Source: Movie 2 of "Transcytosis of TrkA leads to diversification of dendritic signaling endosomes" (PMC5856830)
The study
The authors culture superior cervical ganglion neurons from newborn FLAG-TrkA knock-in mice in microfluidic chambers that separate axons from cell bodies. They follow TrkA, the NGF receptor, after its uptake at distal axons, and ask which endosomes carry it and how these behave.

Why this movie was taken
It is cited for live imaging of axon-derived TrkA endosomes in dendrites. After overnight NGF deprivation with a caspase inhibitor, NGF and Cy3-coupled anti-FLAG antibody were given only to the distal axon chamber for 30 min, then washed off. White signal is this antibody, reporting FLAG-TrkA taken up at axons. Single panel, confocal. Labels mark the microgrooves side (left) and cell body chamber (right). White lines outline two processes, presumably dendrites, though not labelled as such. Clock runs from 1 s to 8 min 19 s; the methods state 1 frame/s. Scale bar 20 µm.

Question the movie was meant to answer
How do TrkA-carrying endosomes behave over time in dendrites, in terms of position, direction and speed?

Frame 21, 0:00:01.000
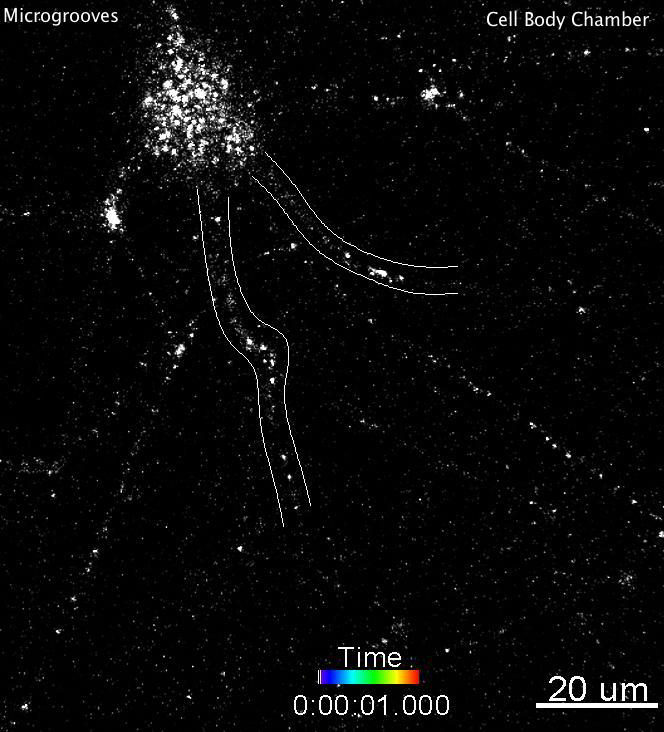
Sympathetic neurons depend on NGF released by their targets, so a signal captured at the axon tip must reach a cell body far away. NGF binds TrkA at the distal axon, the receptor is internalized, and, as other work shows, TrkA endosomes travel along axonal microtubules to the soma, with a dynein adaptor required for the transport, and later appear in dendrites, where they support survival and synapse formation [PMC5811214]. Anti-FLAG antibody was given only to distal axons, so labelled puncta here most likely hold receptor that has already made that journey; the antibody reports where TrkA is, not whether it is still active or NGF-bound.

Delivery is well advanced as filming starts. The soma, about 17 µm across, is packed with separate puncta, which suggests many individual endosomes rather than one merged compartment. Far fewer have entered the two outlined processes, which the authors' title presents as dendrites: a small group sits at the bend of one, roughly 25–30 µm out, with a few more beyond, and a bright, elongated cluster lies at a similar distance in the other. Beaded rows outside the outlines are probably neurites of this or neighbouring neurons.

One frame cannot show motion. Dendritic microtubules generally have mixed polarity, so outward, inward, reversing or stationary endosomes are all possible.

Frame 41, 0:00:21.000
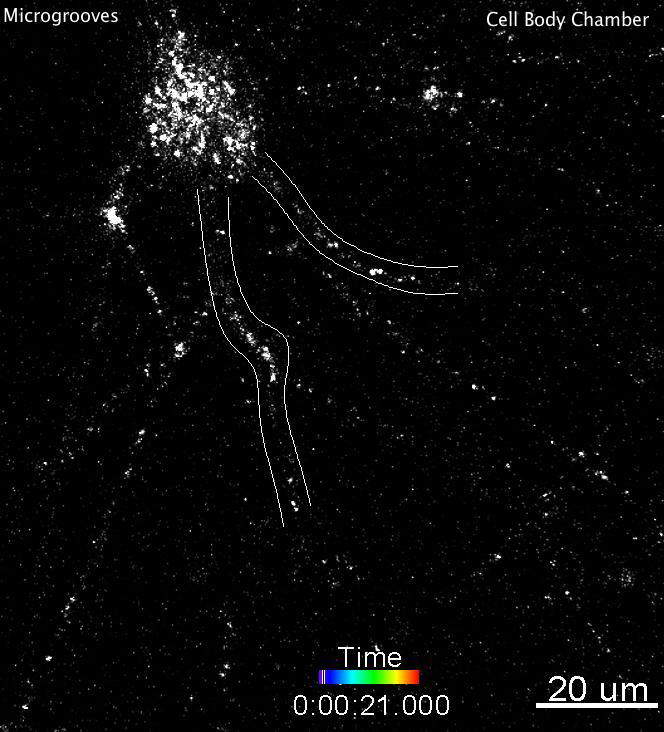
Most dendritic TrkA endosomes hold their positions over these 20 s, while a few already run several micrometres. The bright cluster in the process curving away to the side stays within about 1 µm of its starting place, and the group at the bend of the other rearranges locally without dispersing. Near the soma, a punctum that appears to be a single endosome waits roughly 10 s, shifts about 2 µm outward within about 5 s (0.4–0.5 µm/s), then stops again. Beyond the bend, one carrier runs about 7 µm outward by 10 s (around 0.7 µm/s), passes a stationary endosome without dislodging it, and stops beside another that is also parked.

Both directions are in use from the start: beside the side cluster, one small punctum moves about 3 µm outward by 13 s and then turns back toward the cluster. Such stop-and-go behaviour suggests brief microtubule motor engagement between tethering or balanced opposing motors, but the movie does not identify the motors. Passing a parked neighbour means that the halt is a property of the parked endosome or its attachment, not a block in the track.

Outside the outlines, a beaded row fills the neurite that leads away from the bright patch beside the soma; its puncta stream away from the patch, so this neurite, perhaps an axon, carries denser and more one-directional traffic. The soma stays packed, with no obvious wave of export.

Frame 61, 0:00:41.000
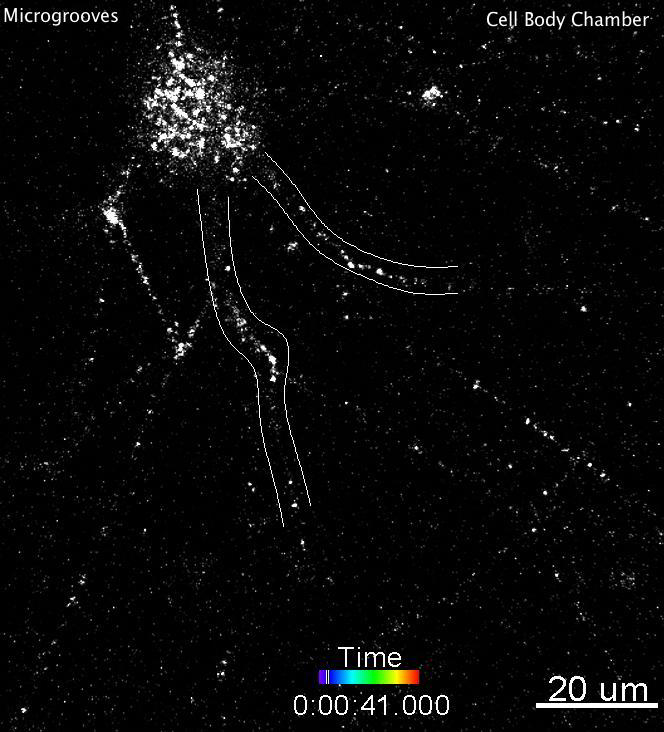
Dendritic TrkA endosomes now show longer runs, in both directions. The punctum near the soma waits about another 10 s, then moves further outward, covering about 6 µm in this interval, mostly after 31 s (roughly 0.6 µm/s). In the side process, the bright cluster stretches and then separates by 34 s: one part stays put, while the other moves about 4 µm inward and has stopped by 38 s. Nearer the soma in the same process, a smaller punctum starts at about 26 s and runs about 8 µm inward by 41 s (around 0.5 µm/s), still moving.

The split suggests that the cluster held several closely spaced endosomes rather than one large compartment, though fission is possible. Because dendritic microtubules generally have mixed polarity, direction alone cannot distinguish dynein from kinesin.

The group at the bend and the two parked puncta beyond it remain nearly in place, yet a carrier leaves the outer of these at about 34 s and is about 6 µm further out by 41 s; it is probably the one that had just arrived there. Endosomes therefore seem to switch motility individually. The soma remains packed, and the stream in the neurite leading from the patch beside the soma continues away from it.

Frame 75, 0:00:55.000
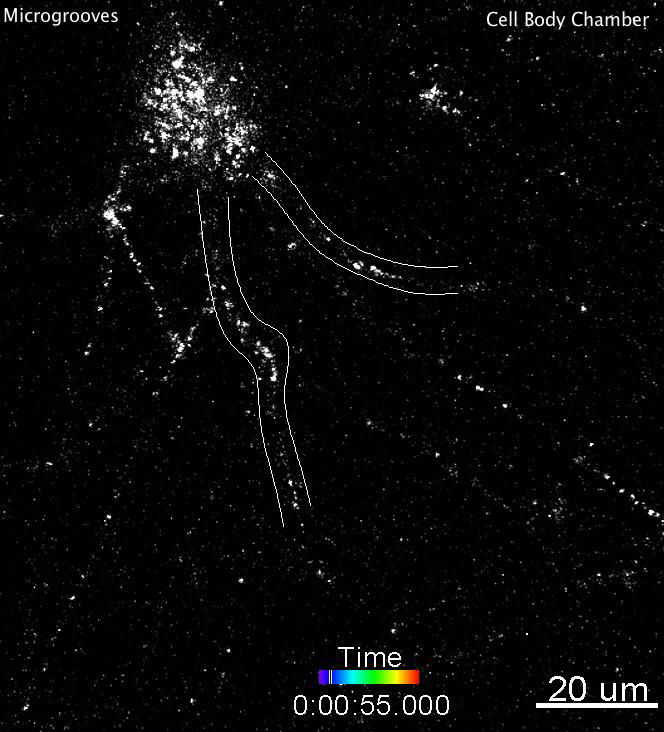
Individual TrkA endosomes keep switching between pausing and moving, and a neighbour's state does not predict theirs. In the side process, the two parts of the former cluster sit about 4.5 µm apart until roughly 48 s. Then the outer one moves inward and the inner one slightly outward, each about 1 µm, leaving a gap near 3 µm. They approach without visibly merging, so the earlier separation did not commit them to different destinations. Short shifts in opposite directions fit opposing motors or mixed-polarity microtubules. Closer to the soma, the punctum that has been running inward reaches the base of the process at about 51 s, after some 13 µm (around 0.5 µm/s), and is lost against the signal there. A dendritic TrkA endosome can thus travel back to the edge of the soma.

In the other process, the punctum followed earlier slows and stops at about 48 s beside another that has been parked there for some 20 s, several micrometres short of the inner edge of the group at the bend. Beyond the bend, the exported carrier reaches a point about 12 µm past the parked outer punctum by 53 s (0.6 µm/s overall). The bend group and parked distal puncta stay almost in place, so the bend may be a site where endosomes are retained.

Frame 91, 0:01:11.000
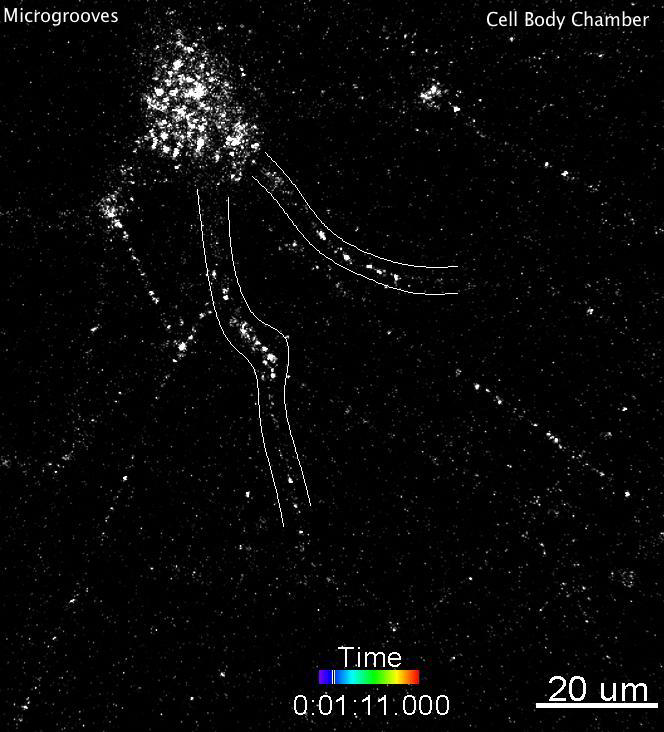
TrkA endosomes in the side process are spreading apart, confirming that the original cluster held several carriers. Its inner remaining part creeps about 2 µm toward the soma over the 16 s (roughly 0.15 µm/s, far slower than earlier runs), while the outer part resolves from about 62 s into separate puncta: one holds the original place, and from about 66 s another moves about 3 µm outward. Nearer the soma, a punctum becomes distinct at about 64 s and probably moves about 4 µm outward by 70 s (around 0.6 µm/s). Oppositely directed movements thus occur within one short stretch of process. The slow creep could be motors working against tethers or opposing motors, or brief steps between pauses.

At the bend of the other process, endosomes rearrange but remain grouped; on its soma side, the punctum that had been parked there shifts about 2 µm inward by 65 s, while its newly arrived neighbour moves about 1 µm outward. Beyond the bend, the two parked puncta hardly move, but the carrier that had travelled past them turns back after about 55 s and has covered some 8 µm toward the soma by 71 s. An outward run of this length therefore does not commit an endosome to the distal dendrite. The soma remains packed.

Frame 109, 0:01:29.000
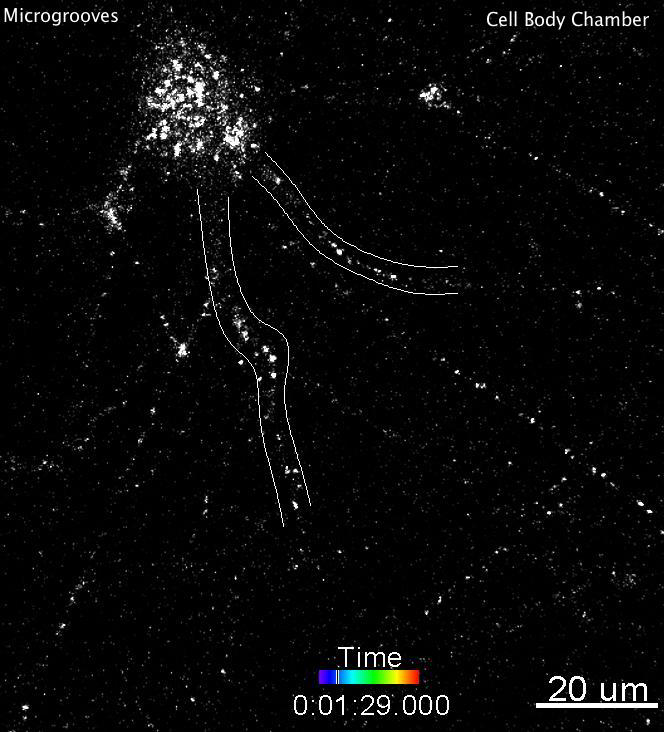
The bend in the dendrite can release TrkA endosomes on its outer side, and the run that follows is the fastest so far. A carrier emerges just beyond the bend's bright outer end at about 73 s and reaches a parked punctum about 15 µm further out by 85 s (around 1.2 µm/s), where it stops beside it. The earlier distal runner completes its return at about the same time, reaching the outer parked punctum by 76 s. Arrivals from both directions thus halt next to parked endosomes, which fits preferred stopping places. At the bend itself, one carrier creeps outward until about 83 s and then turns back; of two puncta on its soma side, one stays put and the other is lost after 70 s.

Endosomes can also meet and part again without lasting fusion. In the side process, the carrier lying further out runs about 5 µm inward between 71 and 78 s (0.7 µm/s) and appears with its neighbour as one bright spot. By 83 s two puncta are resolved again, and one lies about 5 µm beyond the meeting point by 87 s (roughly 1 µm/s) before slipping back. Identities are uncertain through the overlap, so the carriers may have passed or swapped places. Further out, the parked spot stays while a carrier leaves it and moves about 3 µm outward.

In the unoutlined neurite leading from the patch beside the soma, the row clears from the patch end as its last carriers run away from it, which supports transport away from the patch.

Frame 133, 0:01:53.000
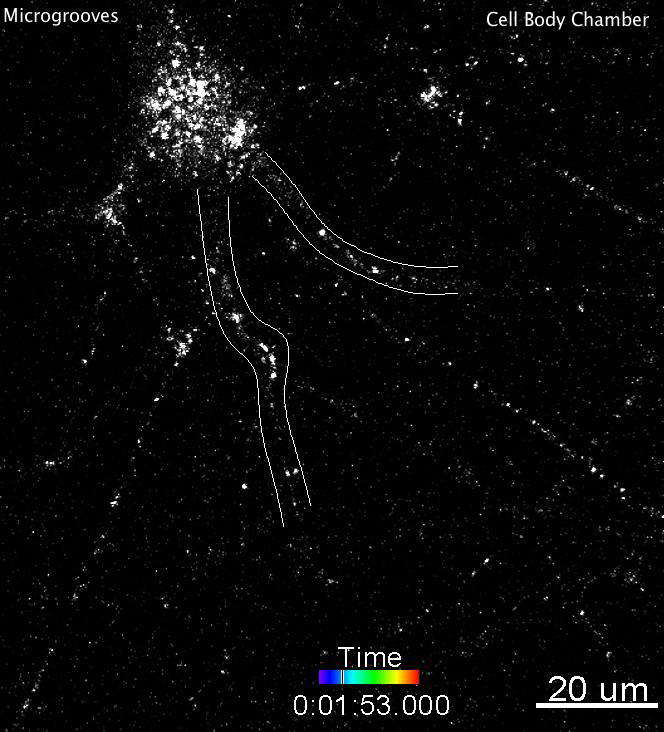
TrkA endosomes in the side process continue to run, pause and reverse, and one excursion now spans much of the process's inner half. A bright punctum leaves the crowded middle stretch and probably moves 7 µm or so inward by 101 s, close to 0.8 µm/s, although similar neighbours leave its identity uncertain. A single punctum then steps outward more clearly, about 4 µm between 107 and 111 s (roughly 1 µm/s), and stops. Approaching the soma therefore does not commit a carrier to returning there. At the far end, the carrier that had moved outward comes back about 3 µm and rejoins the parked spot by 97 s; that spot then holds its position.

At the other process's bend, the inner subset condenses to one bright spot that moves inward by about 3 µm, while the outer row barely moves. Beyond it, the newly arrived carrier pauses beside the parked punctum as a side-by-side pair. The next parked punctum out dims somewhat but stays in place, and a faint carrier leaves it at about 100 s, moving about 7 µm outward in 6 s (over 1 µm/s). Parked endosomes and fast runs thus coexist in the same few micrometres.

In the unoutlined neurite, fresh carriers enter from the patch beside the soma at about 90 s and travel its length by 115 s (around 1 µm/s), so traffic there keeps its direction away from the patch.

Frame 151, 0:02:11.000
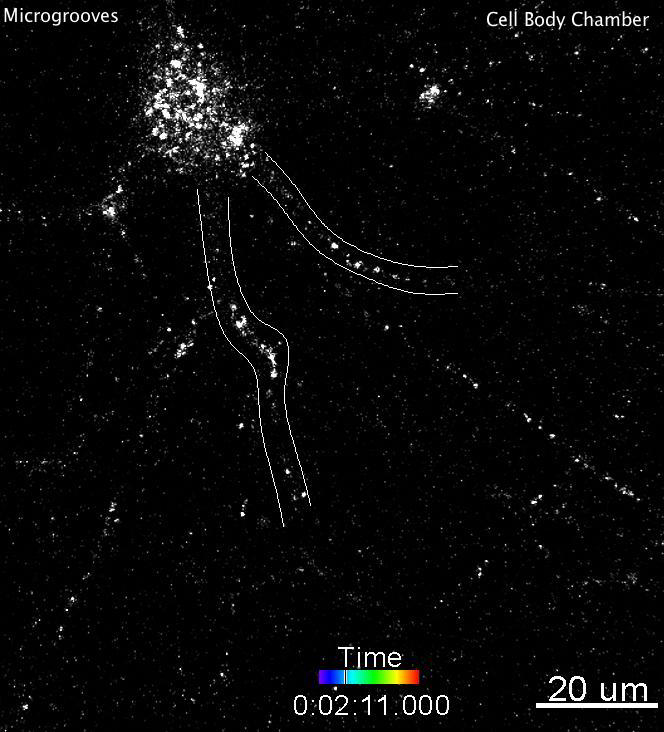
A TrkA endosome that has paused beside a parked one can restart alone. One of the pair beyond the bend, probably the carrier that arrived there by its fast run at about 85 s, leaves after 116–119 s and lies about 4 µm further out by 128–131 s (roughly 0.3–0.4 µm/s). The other, in place since filming began, stays put. The same stretch of dendrite can therefore hold one endosome for seconds and another for minutes; release from a tether or a shift in motor balance could free one carrier and not its neighbour. The next parked punctum out also remains, so the moving carrier draws level with it without displacing it.

In the side process, the bright punctum waits until about 122 s, moves roughly 4 µm outward by 128 s (around 0.7 µm/s), then slips back about 2 µm. The puncta beyond it respace into a short row without clear net transport, and the parked spot there does not move.

At the bend, the condensed inner subset loosens again from 119 s into several puncta reaching toward the outer group, whose far end barely moves, so its condensation was temporary clustering rather than stable fusion. The soma remains packed.

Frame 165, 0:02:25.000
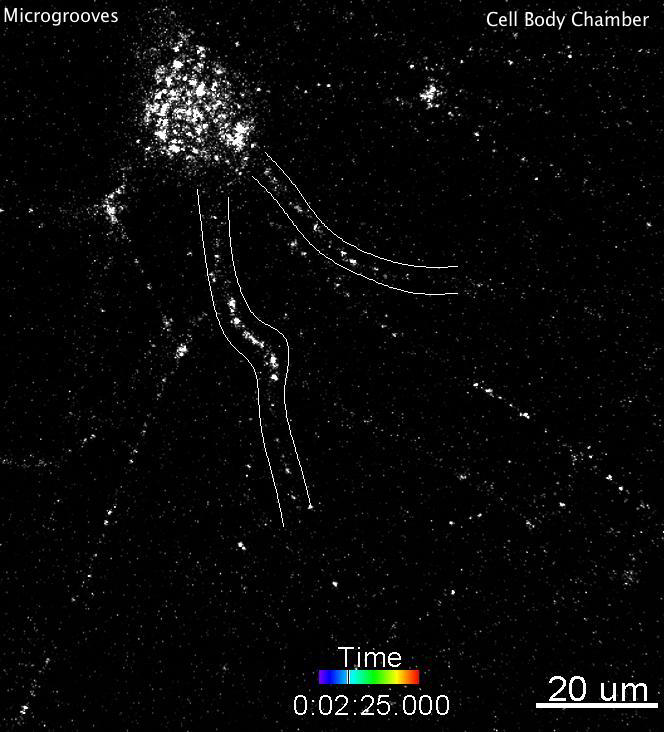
TrkA endosomes in one stretch of dendrite continue to make opposite choices, and net progress can come from repeated short runs. The carrier that left the distal pair beyond the bend holds until about 136 s, then steps another 2 µm or so outward by 140 s, reaching the outline's far end, where it stays. Its former partner still does not move appreciably, so a second advance followed the first release without a return.

In the side process, the bright punctum reverses its last outward run: it probably travels about 3 µm inward by 136 s (around 0.6 µm/s), creeps another 1–2 µm and looks dimmer. Its outer neighbours follow later, shifting inward by a micrometre or so, while the parked spot beyond them does not move. Such delayed starts favour control of individual carriers over bulk movement of the dendrite.

At the bend, puncta now bridge the gap between inner and outer subsets, with one carrier moving about 4 µm outward from the inner subset between 131 and 145 s. The outer end stays bright and in place.

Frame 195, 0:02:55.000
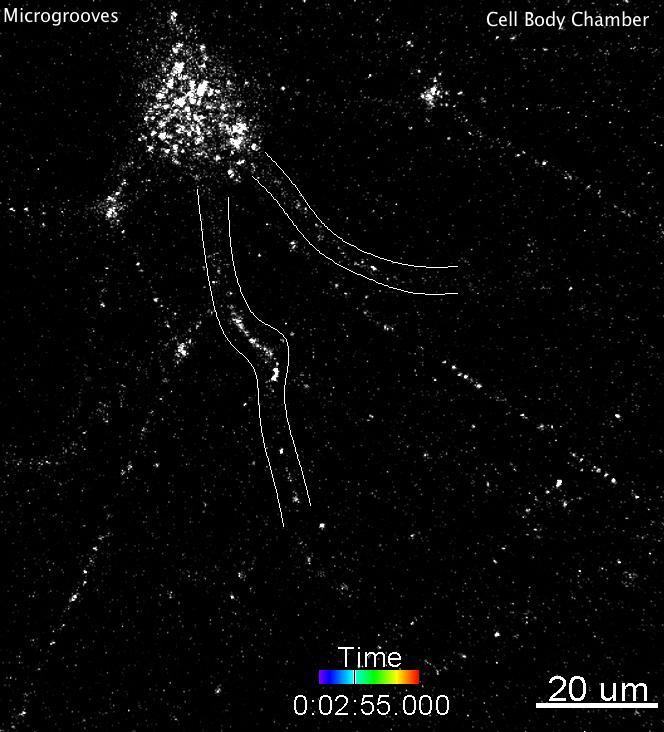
A TrkA endosome parked since filming began now restarts, and it moves toward the soma while its former partner advances. The one left behind beyond the bend sets off at about 143 s, creeps about 4–5 µm inward by 167 s (around 0.2 µm/s) and stops again. So more than two minutes of immobility was a long pause, not permanent anchoring. The partner waits until about 155 s, then advances another 3–4 µm outward, mostly by 165 s, so its earlier halt was also a pause. It now lies outside the outline, displaced to one side of the outlined dendrite's path, so it may be following a thin branch or a separate neurite lying along it. The outermost parked punctum on the main path stays where it was.

In the side process, carriers spread inward: a bright one moves about 6 µm toward the soma between 145 and 162 s (around 0.4 µm/s), and a fainter one ahead of it continues inward too. This largely empties the middle stretch, while the parked spot beyond it does not move.

At the bend, the inner end shifts 2–3 µm outward, and from about 163 s one carrier creeps outward from the inner subset toward the bright outer end. This again suggests loose retention.

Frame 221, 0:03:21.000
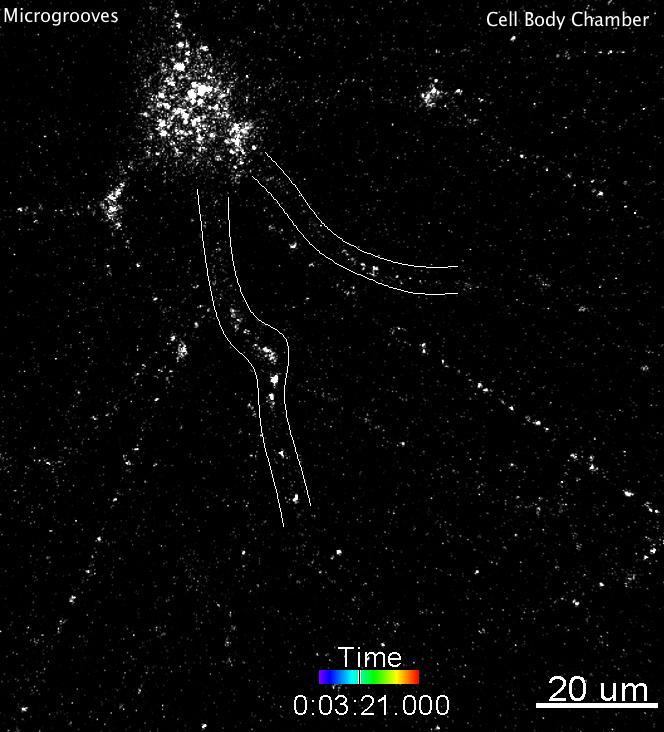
TrkA endosomes again leave the bend in the dendrite on its outer side, even from a spot that looks fixed. The carrier creeping outward from the inner subset reaches the bend's bright outer end by about 190 s. At about 198 s a bright punctum then separates from that end and lies about 3 µm further out by 201 s (around 0.7 µm/s), while the spot it left stays bright. Arrival and release within seconds suggest a site where carriers collect and exchange, though the images cannot show whether the one that left is the one that came. The group's inner part thins into scattered puncta.

Beyond the outline, the carrier from the distal pair advances about another 7 µm by 192 s, then holds. It has covered roughly 15 µm since 119 s without a visible return, averaging about 0.2 µm/s because pauses separate its runs, and its path keeps diverging from the dendrite's. On the main path, a carrier runs the other way, about 10 µm inward between 175 and 186 s (close to 1 µm/s), and stops at the outer parked punctum. Two puncta nearer the bend stay put.

In the side process, the parked spot does not move, while a faint carrier runs about 9 µm inward to the base by 202 s (0.5 µm/s), another return to the edge of the soma.

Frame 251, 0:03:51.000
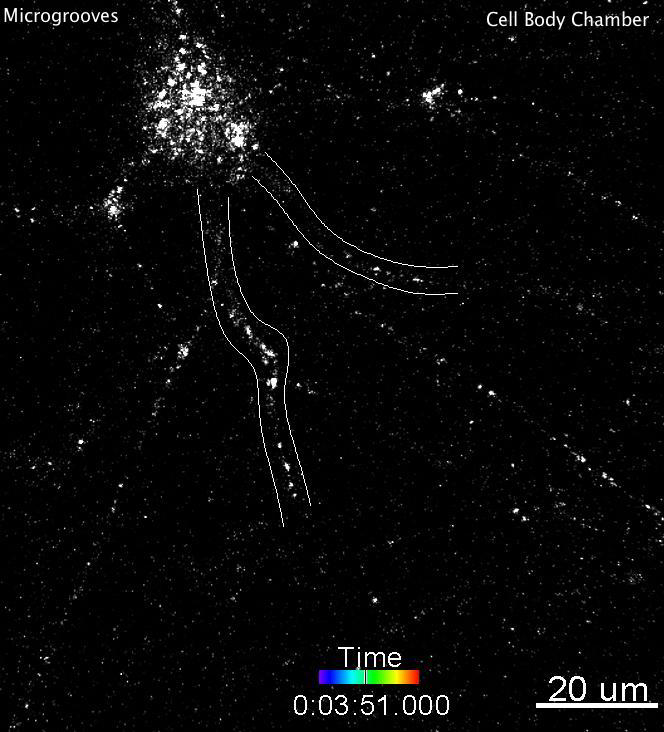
The dendrite is passing TrkA endosomes outward from the bend, and release there can lead to a sustained run. The carrier that had just left the bright outer end goes on, advancing another 7 µm or so by 212 s (around 0.6 µm/s) to a punctum parked since about 167 s. One carrier stays there and one continues another 4 µm by 225 s; whether they swapped at the meeting cannot be seen. At the same time a carrier leaves the outer parked punctum and moves about 3 µm inward by 210 s. By 231 s the distal stretch holds about four puncta instead of two, while the bright spot at the bend still has not moved. Retention and export therefore coexist at one site, consistent with carrier-by-carrier control.

The rest of the bend group brightens at its inner side around 211–216 s, then lies as a loose chain, without lasting fusion.

In the side process, the parked spot stays put, while from 213 s another becomes distinct about 7 µm beyond it and drifts 1–2 µm inward; its source was not seen.

The carrier beyond the outline rests until about 208 s, then travels about 10 µm further out by 231 s (around 0.4 µm/s), always along the thin process that diverges from the dendrite. It may be in a thin branch, or in another neurite that had run alongside.

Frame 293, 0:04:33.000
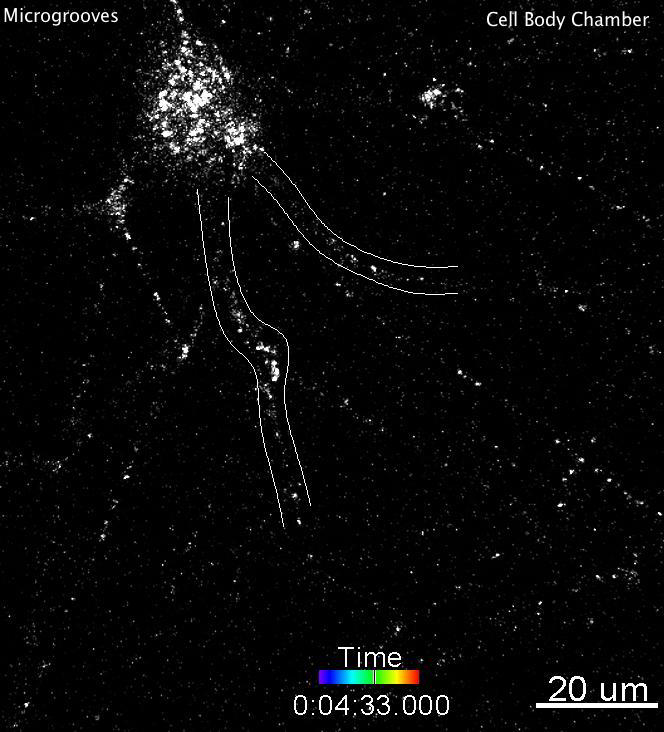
The bend in the dendrite takes TrkA endosomes back as well as releasing them, so the earlier outward runs did not establish a one-way flow. The carrier most recently exported sets off inward at about 238 s, pauses briefly about 8 µm beyond the bend's bright end at 253–257 s, covers the rest by about 269 s (around 0.5 µm/s) and then merges visually with the end cluster by 273 s. Apart from passing a parked neighbour at about 243 s, where identities could have been exchanged, its path is continuous, so its round trip from the bend lasted about 75 s.

Other carriers stay out: the outer parked punctum is unmoved, another appears to leave it at about 241 s and stops about 4 µm further out, and one remains parked about 10 µm beyond the bend. The bend cluster has become more compact and brighter as inner carriers also move 4 µm or so outward into it, which fits carriers gathering at a retention site; fusion is not shown.

In the side process, a carrier runs about 6 µm inward to the base between 248 and 257 s (0.7 µm/s), apparently entering the soma, while an outer one moves about 4 µm outward and the parked spot stays. In the unoutlined neurite leading from the patch beside the soma, carriers again travel away from the patch (0.7–1 µm/s).

